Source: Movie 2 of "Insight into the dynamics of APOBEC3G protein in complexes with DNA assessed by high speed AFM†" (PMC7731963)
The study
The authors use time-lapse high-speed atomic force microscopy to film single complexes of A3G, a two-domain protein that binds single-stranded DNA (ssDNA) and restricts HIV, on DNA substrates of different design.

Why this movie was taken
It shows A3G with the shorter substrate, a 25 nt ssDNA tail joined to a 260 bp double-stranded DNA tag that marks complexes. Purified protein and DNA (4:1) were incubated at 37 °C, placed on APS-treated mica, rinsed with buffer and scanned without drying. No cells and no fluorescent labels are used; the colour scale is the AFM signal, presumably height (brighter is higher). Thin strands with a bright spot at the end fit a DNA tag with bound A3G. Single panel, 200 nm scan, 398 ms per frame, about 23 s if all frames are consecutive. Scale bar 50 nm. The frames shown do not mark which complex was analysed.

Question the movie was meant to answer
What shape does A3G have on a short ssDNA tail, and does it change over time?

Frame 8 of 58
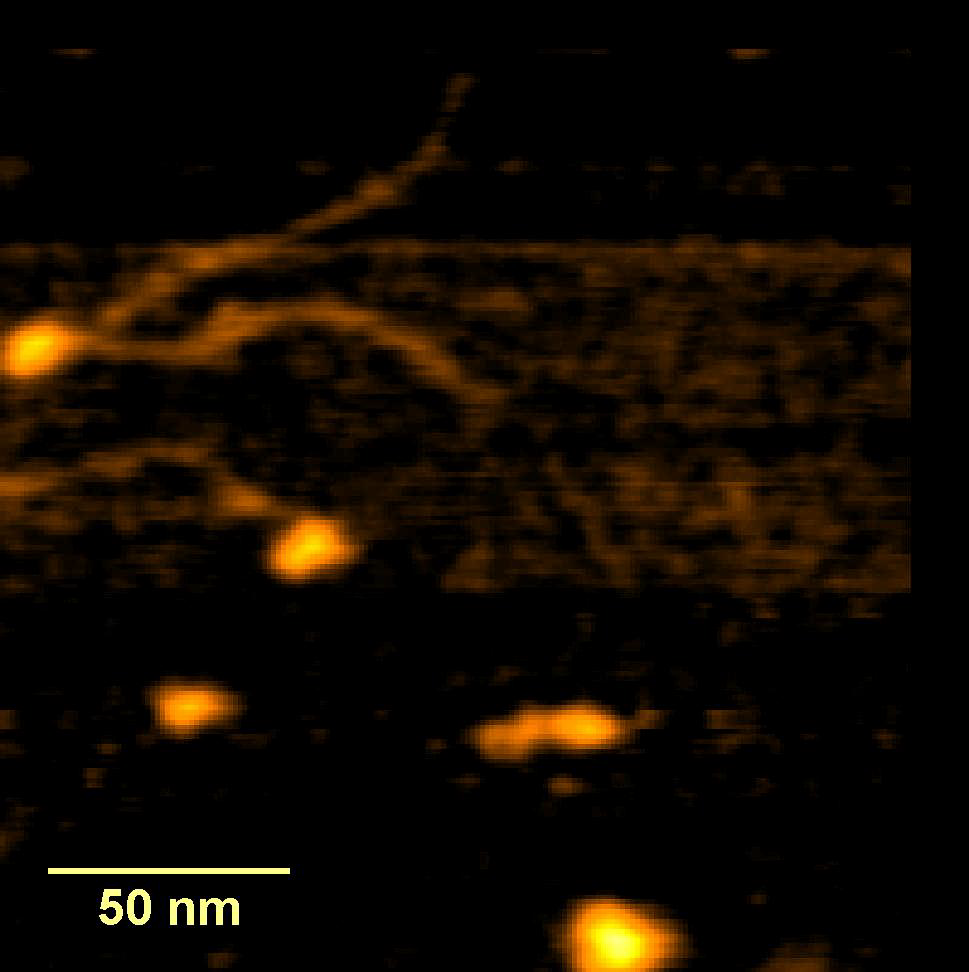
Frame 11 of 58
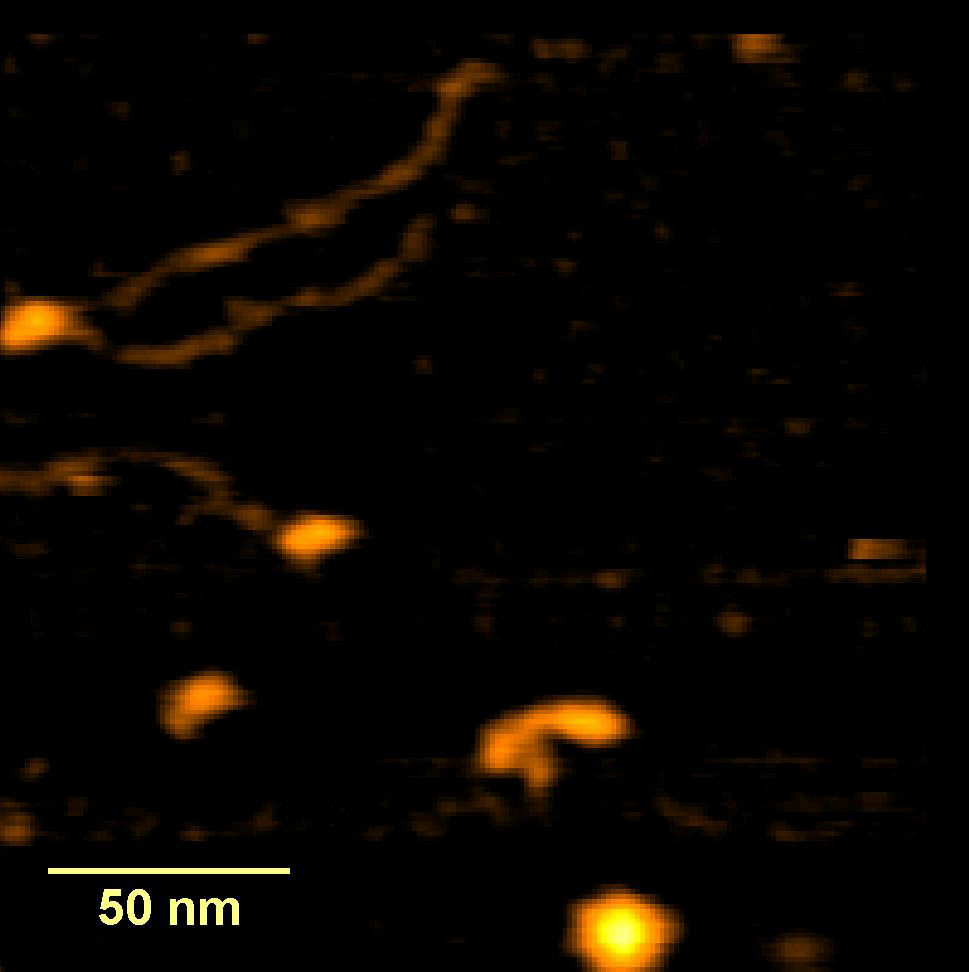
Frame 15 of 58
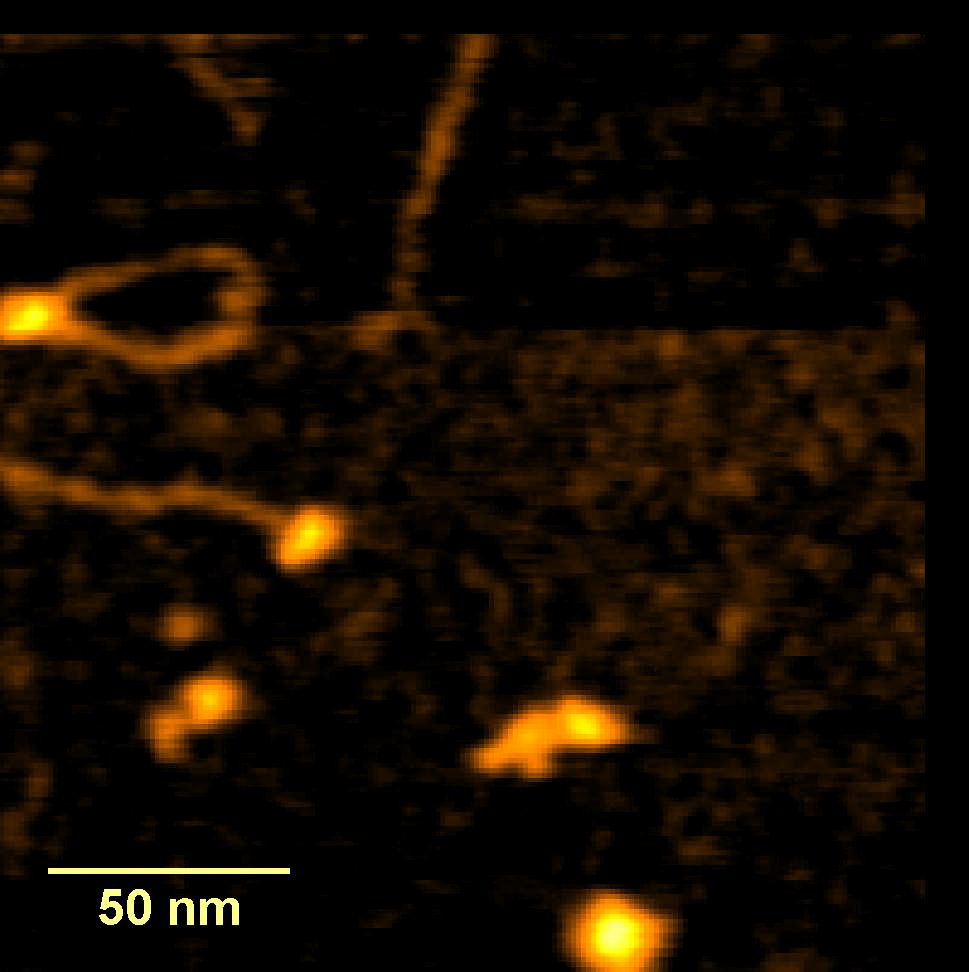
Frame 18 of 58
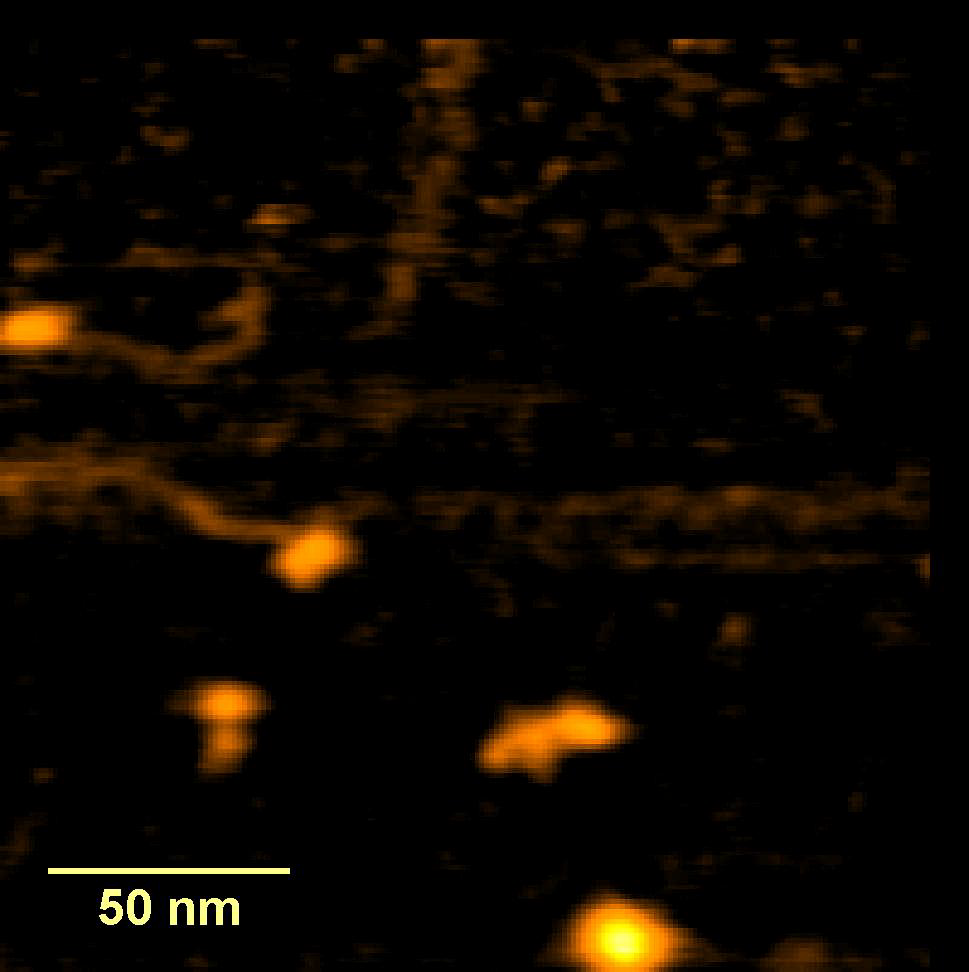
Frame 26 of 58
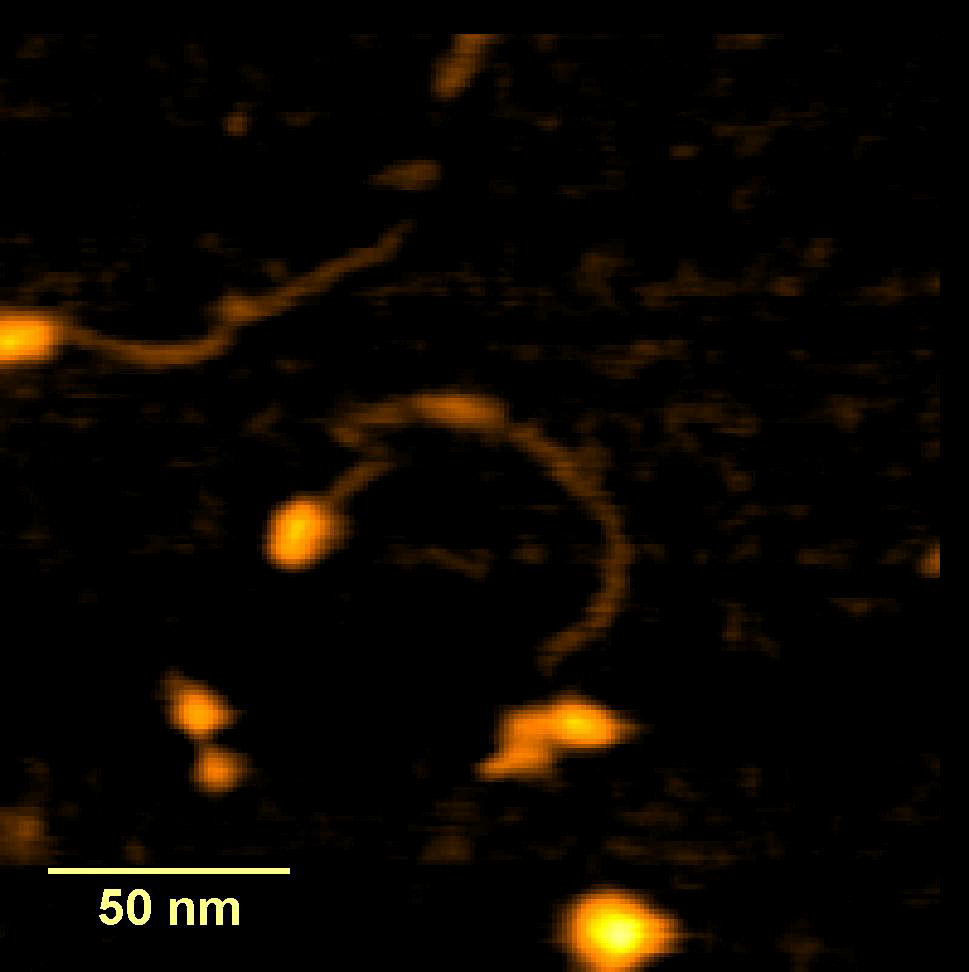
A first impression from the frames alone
A tail-bound A3G closes its own 260 bp duplex into a protein-anchored loop. In frames 14, 15 and 17 the free half of the upper duplex folds back and meets the A3G, making a closed teardrop with a contour of about 90-100 nm, close to one tag. At frame 18 the return arm is largely missing, and by frame 20 the duplex is open. Bending a duplex of under two persistence lengths this far costs energy, so something should hold the end. Inference: a second DNA-binding surface on A3G, or a second subunit, grips the far blunt end. Against this, mica could hold the end, and the turn sits at a small knob that may kink or pin the DNA.

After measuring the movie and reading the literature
DNA tag briefly loops back to its protein
Once, for four frames (about 1.6 s), a short DNA tag folds back until its free end reaches the protein on its other end; it bends at a stray particle stuck to the surface, so the bend alone does not show that the protein grips the DNA, and weak contact with the protein stays untested.

No protein-free control, particle-free surface or second 25 nt movie is available, so the cause of this single event is inferred.

What is seen. One of two A3G-tagged DNAs forms a closed teardrop in 4 consecutive frames (14-17, about 1.6 s), loses its return arm in frame 18 and is open in frame 19. The loop measures 87-94 nm outside the protein, like the open tag (median about 93 nm) and close to 260 bp (about 88 nm). The first reader's observation is right.

Why it does not show a grip. The reader argued that so stiff a duplex would not stay bent unless something held its end. Two results weaken this. First, the knob at the turn is not on the DNA: a compact spot stays within about 3 nm of that place after the tag leaves, brighter than any of 5,000 random positions. The tag touches this fixed particle in 45 of 45 usable frames. Second, in the gap movie a duplex keeps a U-turn with its end free, at similar apparent bending cost (8.0 against 9.1-9.9 kT; a rough comparison). A simple chain model makes loop closure very rare for a free tag but common once the half-tag is already turned toward the protein; it does not explain the turn itself.

What counts against the surface reading. Contact with the particle is constant, yet the loop fills only 4 of 45 frames, so the particle is not sufficient. The near end of a second duplex lay beside the same A3G in 5 of 12 earlier frames, and the strict contact test passes 3 of 4 loop frames, then only 1 of 27 later ones. No visible patch is left at that docking spot in frames 20-45. Weak contact between one A3G and duplex ends therefore remains possible, as does an invisible patch of mica. AFM width cannot tell touch from nearness. A second subunit is unlikely on blob area, though area was not calibrated to mass.

Repeats. 0 of 2 other movies show an end-to-protein loop, but both use longer DNA.

The paper. It analyses the other complex in this movie; Figs 5, 6 and 8 and the supplement show no loop. Nearest is PMC6946564, where A3G stabilises loops in single-stranded DNA. A3G binds duplex less tightly.

Verdict: a real, single event, most likely surface-guided folding (about 65%), with weak end contact at about 18-20%. Low interest.

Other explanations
1. A single A3G weakly contacts duplex ends, with the particle helping the fold: about 20%. For: two different ends at the same side of one A3G (5 of 12 frames, then 3-4 of 4); no visible patch there; the paper infers one domain can leave the ssDNA. Against: one event, 0 of 2 other movies, A3G binds duplex less tightly than ssDNA, and AFM width cannot tell touch from nearness.
2. Invisible charged patch of APS-mica holds the end: part of the surface account; not testable here.
3. A second A3G subunit grips the end: about 3%. Against: single-protein-like area, 118 against 108 nm2; area was not calibrated to mass.
4. Tip or scan artefact: about 3%. Against: four frames and a conserved contour.
5. The return arm belongs to the second duplex: about 9%. For: both arms follow nearly the same track and the change falls between two frames. Against: the loop equals one tag, the second duplex is visible elsewhere, and the loop opens into the same tag in frames 18-20.

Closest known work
PMC6946564 (opened, passages) is nearest: optical tweezers show A3G stabilises loops in ssDNA, consistent with its two domains binding separately. Same: bridging idea. Differs: ssDNA in bulk force data, not a duplex end on a surface.
PMC3961392 (opened, passages): A3G binds double-stranded DNA less tightly than ssDNA; sliding, jumping and intersegmental transfer discussed. No loop imaging.
PMC4048275 (opened, passages): AFM of A3A, which also binds duplex arms; says A3G keeps strong ssDNA specificity.
PMC4621513 (opened, passages): AFM of A3G at ends of tail DNA; no loop in the passages read.
PMC6298963 (not opened): A3G multimers by AFM.
Left as new: only the one loop itself; a grip on the duplex end is not shown.

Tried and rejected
Bending cost as proof of a grip: rejected, a similar turn persists in the gap movie with the end free. Second subunit: not favoured on blob area. Scan artefact: not favoured on conserved contour. Knob as part of the DNA: rejected, it stays when the DNA leaves. Visible sticky patch at the docking spot: looked for, not found in frames 20-45; frames 49-58 unusable because the A3G itself has moved into that window. Particle contact as sufficient cause: rejected, 45 of 45 frames have it and 4 loop.

